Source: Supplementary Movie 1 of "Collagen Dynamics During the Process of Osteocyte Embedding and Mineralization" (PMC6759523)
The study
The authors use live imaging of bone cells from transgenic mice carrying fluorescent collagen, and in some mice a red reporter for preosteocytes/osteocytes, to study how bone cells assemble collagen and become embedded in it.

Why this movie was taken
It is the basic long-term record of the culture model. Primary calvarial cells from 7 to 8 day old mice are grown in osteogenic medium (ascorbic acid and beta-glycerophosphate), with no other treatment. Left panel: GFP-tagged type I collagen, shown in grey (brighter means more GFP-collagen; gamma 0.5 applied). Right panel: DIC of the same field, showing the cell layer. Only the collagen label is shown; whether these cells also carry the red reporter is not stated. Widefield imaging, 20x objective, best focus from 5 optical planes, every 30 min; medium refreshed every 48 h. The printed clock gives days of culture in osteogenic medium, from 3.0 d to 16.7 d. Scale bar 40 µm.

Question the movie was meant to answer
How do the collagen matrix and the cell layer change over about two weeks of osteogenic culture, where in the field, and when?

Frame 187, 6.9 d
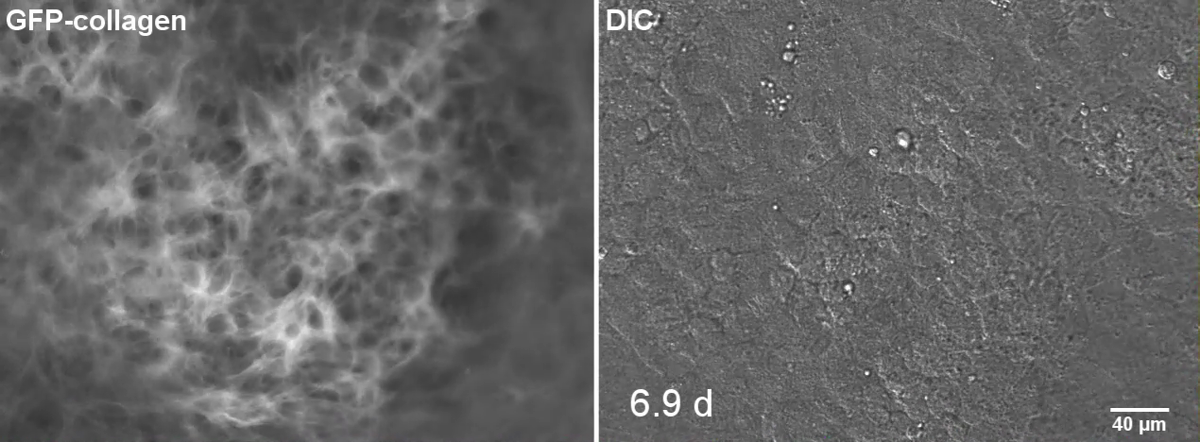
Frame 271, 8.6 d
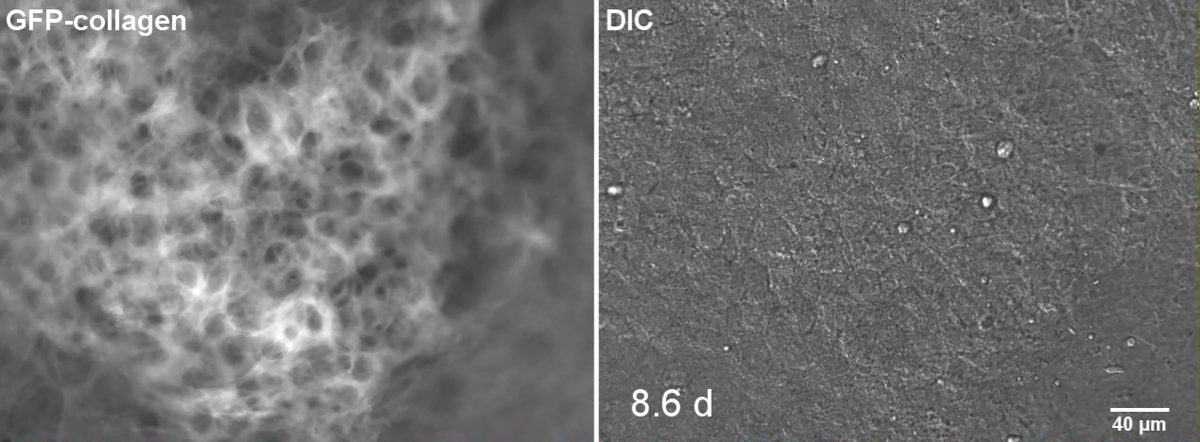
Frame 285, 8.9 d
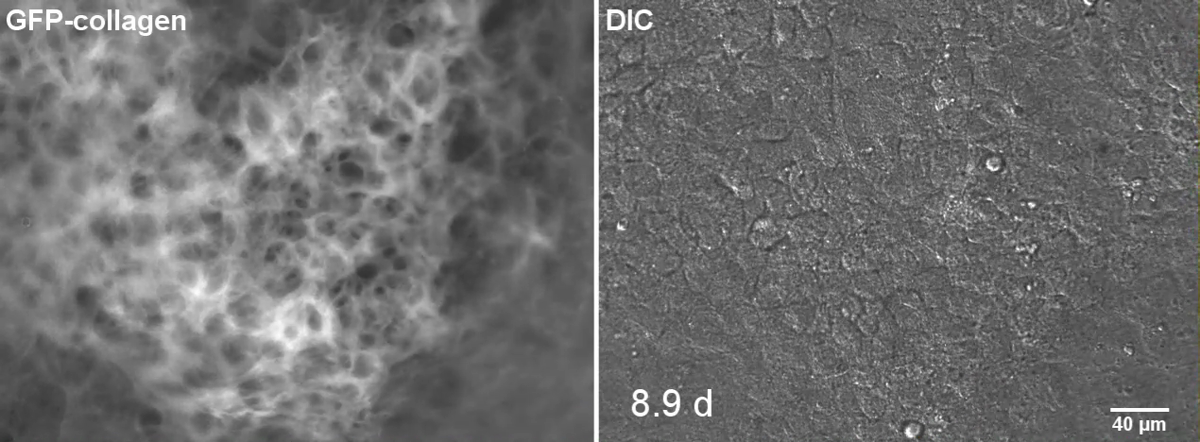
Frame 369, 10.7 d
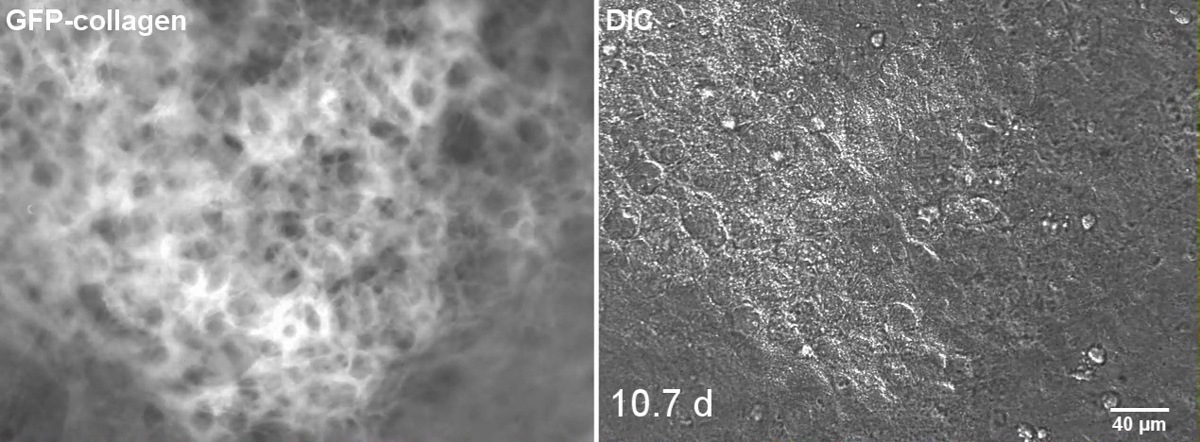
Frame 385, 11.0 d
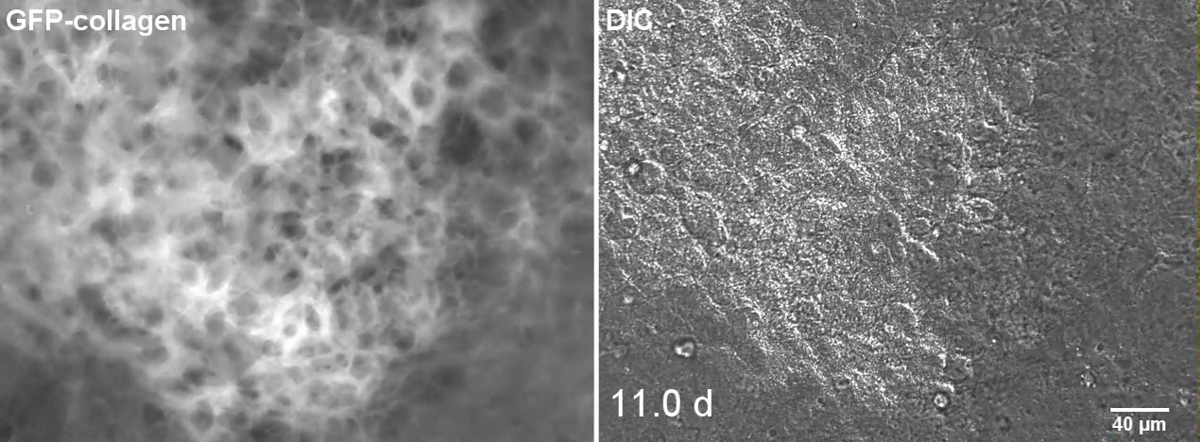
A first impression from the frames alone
Probable mineral does not simply follow collagen age or GFP-collagen brightness. Seen: the first refractile patch (8.9 d) lies over collagen present since about 3.0 d, but away from the brightest junction and the thick double-gapped rim. The next large patches (9.9-10.4 d) form toward the upper part of the newer flank. That area had little organised GFP-collagen at 3-4.5 d and condensed only around 5.3-6.5 d. By 10.4 d the granularity is denser over much of this newer flank than over parts of the original mesh. The apparent delay is thus about six days at one site and roughly four at another. This qualifies the summary's view that mineral starts in the oldest collagen and that maturity controls spread. Inference: local cell state, matrix vesicle release or non-collagenous proteins may set where mineral starts, with collagen necessary but not sufficient. Calcium is not labelled, and collagen without GFP could be older than it looks.

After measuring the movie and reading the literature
Broad mineral follows dense collagen, not oldest collagen
In two imaged bone nodules the places with the brightest, densest collagen turned granular early; in the one nodule where collagen age could be followed, age did not order the broad wave, although the first small spots did lie on old collagen.

What counts against the finding comes first. Brightness does predict where this nodule mineralizes, and the first small spots do sit on old collagen. What survives is narrower: the broad wave of mineral, in the one field where age can be followed, is not ordered by collagen age.

If mineral waited for collagen to age, the mesh present at day 3 should harden first and each later area should follow after an equal delay. A granular patch does appear near 8.9 d at the edge of that mesh; 4 of 4 earliest tiles are on old collagen, but they are neighbours and this is not beyond chance (p 0.068). About a day later separate patches form, mostly over the newer flank, 96-209 um away, and fuse by 10.4 d while part of the oldest mesh is still a gap.

Over 102 nodule tiles, onset did not follow day-3 collagen (rho 0.19) or condensation time (0.15), also after motion correction (0.18). Delay was at least 7.5 d in the old core and 4.9 d on the flank. The old core is not reliably later (7 of 11 tiles; spatial p 0.55).

Brightness at 8.5 d did predict onset: rho -0.57 in the nodule, -0.72 overall, with 11 of 11 brightest tiles early, including the lower rim the reader thought was passed over. Video 7 agrees (rho -0.68 to -0.83, 10 of 10 brightest tiles early). So 2 of 2 mineralizing fields support density, in line with the paper's statement that mineral forms in bright condensed collagen.

Several measurements limit this. Distance from the nodule edge predicts onset equally well (-0.60), though brightness survives allowing for it (-0.64). Time of reaching a fixed brightness correlates (+0.45, p 0.029), so a clock starting at densification remains possible. Video 5 has bright collagen and no mineral-like texture to 13.2 d, with unknown phosphate regime. The first patch appears within 30 min at a step in the 48 h rhythm also seen in Figure S1 and spreads little; a similar patch in Video 7 shifts about, so it may be cell material.

The cause is untested: no calcium label, no cell or protein reporter in this field, and widefield GFP mixes density with thickness. That mineral starts at local foci is known (PMC8008188). The addition is a timing map inside a nodule, from one field for age and two for density.

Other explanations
A. Local cell state, vesicles or non-collagenous proteins decide (first reader). For: separate foci; Video 5; prior work on foci. Against: brightness and position predict much of the order; nothing measured here tests it. About 35% as main factor.
B. Oldest collagen first. For: 4 of 4 earliest tiles on old collagen (p 0.068). Against: no age order among 102 tiles, with or without motion correction; 7 of 11 old-core tiles later than median. About 10% for the wave; about 45% that old matrix helps the first foci.
C. Clock from densification, or position in the nodule. For: GFP-115 time +0.45 (p 0.029); edge distance -0.60. Not separable from density here; about 30% as the better description.
D. The first patch is cell material or exposed by feeding or focus change. For: appears within 30 min at the 8.88 d GFP step, which fits the 48 h rhythm that Figure S1 also shows; a granular patch in Video 7 on dim collagen shifts, changes shape and does not spread by 10.7 d. Against: persists near one place and the authors label it mineral. About 30%.
E. Spread from the first patch. Against: little growth while separate foci arise about 96-209 um away. About 5%.

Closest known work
Nearest: PMC6759523 (source, opened) - same data; says mineral is confined to bright condensed collagen. Left as new: a tile-by-tile timing in which density ranks onset inside the nodule and first-collagen time does not (age: one field).
PMC8008188 (opened, passages): discrete extracellular biomineralization foci; BSP and BAG-75 mark sites before crystals. Same idea of local start sites; no collagen-age history.
PMC11469304 (opened, passages): foci, lag after osteoid deposition and heterogeneous mineral in human osteons; static.
PMC4515588 (opened, passages): time-lapse Raman of mineral spots over 24 h; no collagen history.
PMC4544393 and PMC3583827 (abstracts only): model of collagen maturation, inhibitors and nucleators; preformed collagen scaffold with osteoblasts.

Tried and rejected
No near-duplicate frames found. Flow correction (median 21 px): age result unchanged. Max-slope onset: -0.59 with brightness, +0.10 with condensation time. Several thresholds: same pattern for brightness; age-like +0.11 to +0.45 in nodule depending on cutoff, the highest reflecting near-final brightness; time to half of own 8.5 d level -0.55, opposite to an age clock. Old-later-than-new claim dropped after spatial null (p 0.55). 'First patch does not grow' and 'off bright collagen' narrowed. Positive control: the measure finds the patches the authors arrow and the 10-12 d rise. Video 5 reaches texture 13.2 in bright and 7.2 in dim tiles at 13 d, a slow rise, against about 40 in mineralized main-movie tiles. Video 14 looks like a crop of Video 5; not verified and not used. Not possible here: calcium label, reporter in this field, raw z-stacks.

